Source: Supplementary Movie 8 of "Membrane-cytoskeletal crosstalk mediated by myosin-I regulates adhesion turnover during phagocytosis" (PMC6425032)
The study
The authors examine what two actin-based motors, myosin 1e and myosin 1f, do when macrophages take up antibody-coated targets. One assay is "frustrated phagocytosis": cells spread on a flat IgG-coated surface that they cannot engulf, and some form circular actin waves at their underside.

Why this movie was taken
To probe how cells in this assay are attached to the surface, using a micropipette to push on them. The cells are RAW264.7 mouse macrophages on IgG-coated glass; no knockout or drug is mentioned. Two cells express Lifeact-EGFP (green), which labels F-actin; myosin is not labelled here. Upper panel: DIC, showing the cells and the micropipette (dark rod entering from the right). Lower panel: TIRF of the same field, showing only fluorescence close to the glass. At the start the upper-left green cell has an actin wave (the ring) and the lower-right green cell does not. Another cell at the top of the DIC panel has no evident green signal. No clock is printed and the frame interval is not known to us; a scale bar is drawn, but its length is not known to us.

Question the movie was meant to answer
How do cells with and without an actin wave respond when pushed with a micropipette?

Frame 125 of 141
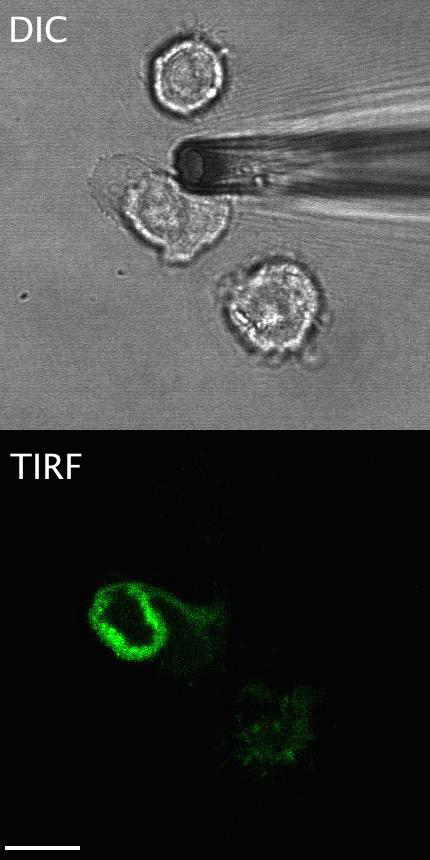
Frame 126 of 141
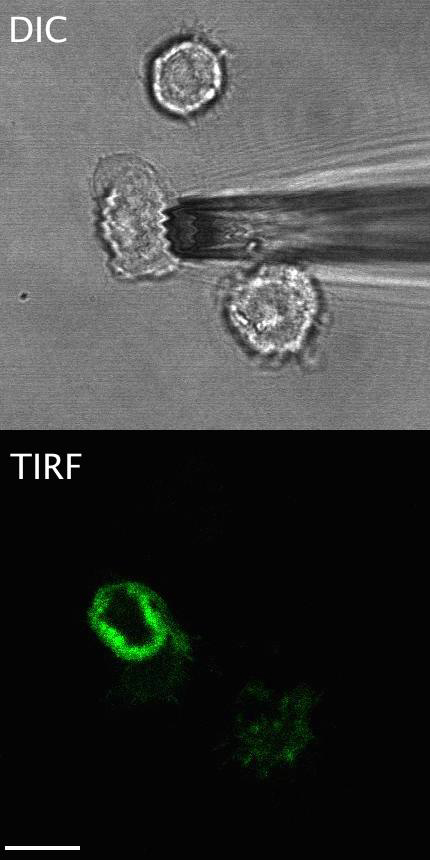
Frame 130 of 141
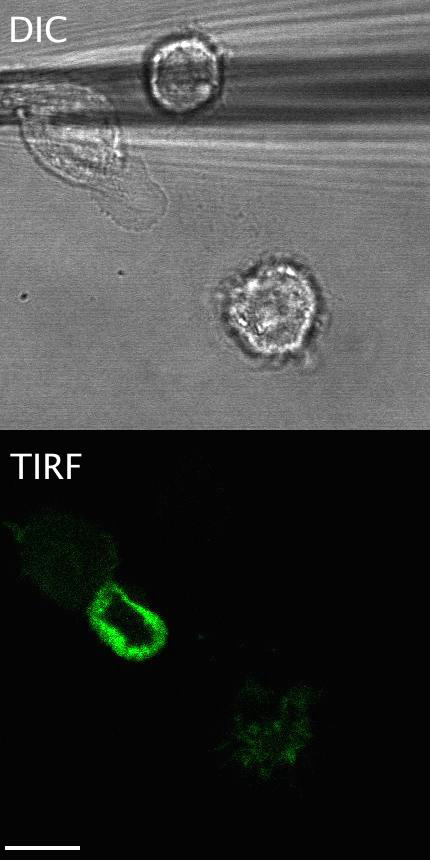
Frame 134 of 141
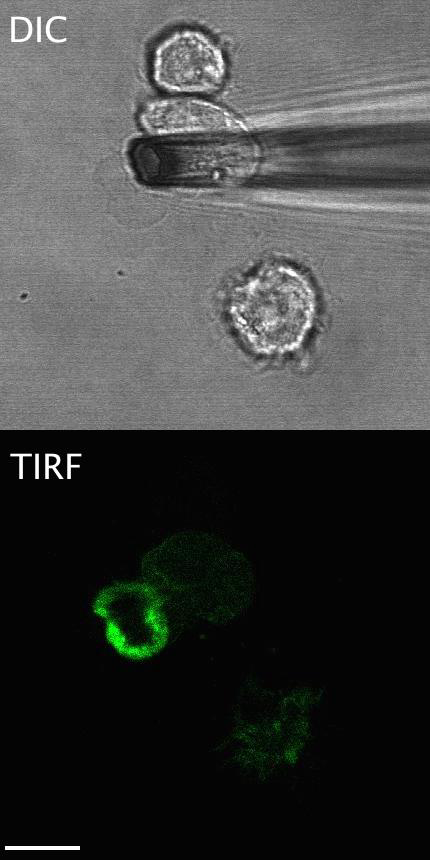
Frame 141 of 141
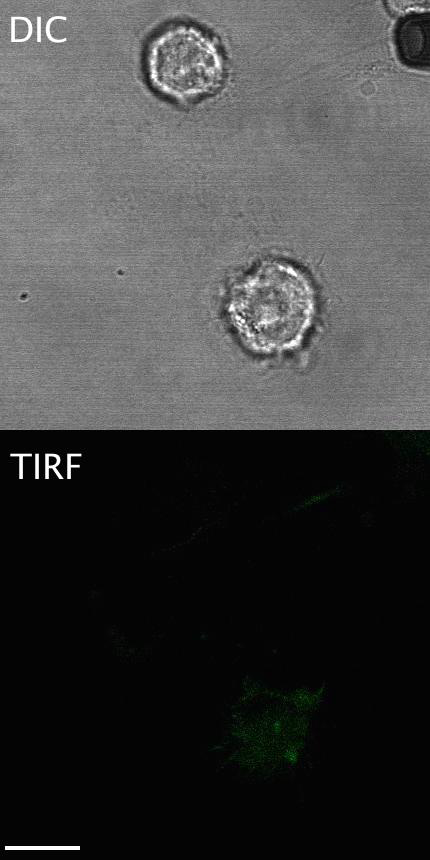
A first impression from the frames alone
Grip is local to the wave: body and outer footprint swing around a ring that stays on the glass. Seen: the body is pushed around the ring from several directions. The faint Lifeact footprint outside the ring moves with the body each time, while the ring's distal half and the lamella edge keep their place. The wave-free cell's whole footprint slipped with its body at frames 75-85. Inference: the wave marks a discrete, strongly anchored patch rather than a cell that is stickier all over. Adhesion in the rest of the wave-bearing footprint looks weak even though it lies in the TIRF layer over the same IgG.

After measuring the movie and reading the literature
Macrophage held by its actin ring
In one macrophage pushed with a needle, the cell body and its faint contact area swing around an actin ring most of which stays fixed to the glass, until a stronger pull tears the cell off.

What cannot be tested comes first. No force is calibrated, no adhesion marker is imaged, there is one wave-bearing and one wave-free cell, and none of the three other movies opened contains a push. The cause of the grip is therefore untested, and nothing below extends beyond these two cells.

A macrophage spread on antibody-coated glass was pushed with a micropipette while F-actin near the glass was imaged. In this one cell the observation holds. Between frames 117 and 134 the faint contact area outside the ring follows the body right, below, left, above and right again, more than 100 pixels in all, and signal in its original place falls to 0.13 by frame 127. Meanwhile 9 of 12 ring sectors stay within 2 pixels in at least 15 of 16 frames, 118-133. The distal arc shifts at most one pixel. Specks on the glass rule out drift.

Several measurements cut against a simple fixed ring. The upper sectors facing the body bend by 8-13 pixels at 129-132, then return. At 134, the last claimed frame, six of 12 sectors have moved. The lamella edge is supported less well: its TIRF edge holds in 13-14 of 16 frames and is hidden by the body in the rest, and DIC tracking was inconclusive. The bending does show that load reached the ring, which argues against shielding. The final pull tears the cell away and leaves part of the distal arc, which fades to 1%. The wave-free cell's footprint moves with its body.

The best account is that the ring with its lamella is a discrete anchor. TIRF reports closeness, not adhesion, so the 'weakly held' outer footprint may not have adhered at all. Wave and lamella hold together and cannot be separated. The pipette had also touched this body earlier, at 77-79.

The main idea is the authors' own: wave-bearing cells 'appeared firmly attached to the substrate by the actin wave structure', and the legend calls the wave adhesive. Figures 2, 3, 6 and 7 do not plot the test. Earlier work reports integrin and closer contact at ventral actin waves in other cells and adhesion proteins at phagocytic podosomes. What remains is a spatial refinement within one cell, so I score it low. Calibrated pushes on many cells with adhesion markers and interference reflection would decide it.

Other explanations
1) TIRF signal outside the ring is close apposition, not adhesion. About 0.35 as a large contributor, compatible with the best explanation. For: TIRF reports proximity only, and footprint signal reappears wherever the body goes. Against: spiky edges before the push suggest some attachment (by eye).
2) The lamella, not the wave, is the anchor. About 0.25. For: they hold together where testable and the body-facing part of the same ring bends. Against: the upper arc too holds to within about 1 px in template tracking to frame 128 while the adjacent footprint leaves. The movie cannot separate the two.
3) Mechanical shielding: a flexible neck spares the ring region from load. About 0.15. Against: the ring bends at 129-132 and tears at 134-137.
4) Earlier handling loosened the outer footprint: the pipette touched this body at 77-79 (footprint centroid (153,141) at 76 to (148,134) at 77). About 0.15. Against: footprint area at 105-117 is about 7,400-7,800 px, against about 6,500 px just before that contact at 75-76 by a slightly different mask.
5) Drift, focus or display artefact. Under 0.02. Frame 96 is dark and 98-99 partly dark in TIRF, outside the claimed interval.
These overlap and need not sum to 1.

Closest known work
Nearest: PMC6425032 (opened; source paper): same movie and same conclusion that the wave is the adhesive structure. Left as new: only the contrast within one cell, footprint outside the ring yielding while most of the ring holds.
PMC3206032 (opened in passages; Case and Waterman 2011): ventral actin waves in other mammalian cells are followed by integrin and by closer membrane-substrate contact in IRM. Same: waves are local adhesion sites. Differs: integrin/ECM, not macrophages on IgG; no pushing in the passages read.
PMC9329332 (opened in passages): podosomes round IgG discs in frustrated phagocytosis with paxillin, talin and vinculin. Differs: structure, not detachment.
PMC12111861 (opened in passages; review): phagocytic-cup actin puncta surrounded by integrin beta2, talin and vinculin; reviews adhesive actin waves.
PMC13142426 (opened in passages): follow-on myo1e/f work on phagocytic podosomes; 'detach' hits concern cell culture, no 'micropipette' hit.

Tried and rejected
Stage drift, repeated frames and focus loss examined and do not explain it. DIC patch tracking of the lamella edge was tried and is inconclusive. First arc intensities included the printed label and scale bar and were replaced by; shifts and footprint positions do not use that mask. 'Interior' values in a check cover 4 pixels and are not used. My first wording, that only the distal half of the ring held, was too narrow: 9 of 12 sectors hold to frame 133. A wholly rigid ring is also rejected. Grip strength was not compared between the two cells, as forces and contact geometry differ. Sector offsets at 76-80 against frame 117 mix slow ring reshaping with any push and are not used. Outer-edge values at the upper angles gave no result (body lies there). Distances are in pixels, as I did not calibrate the scale bar.

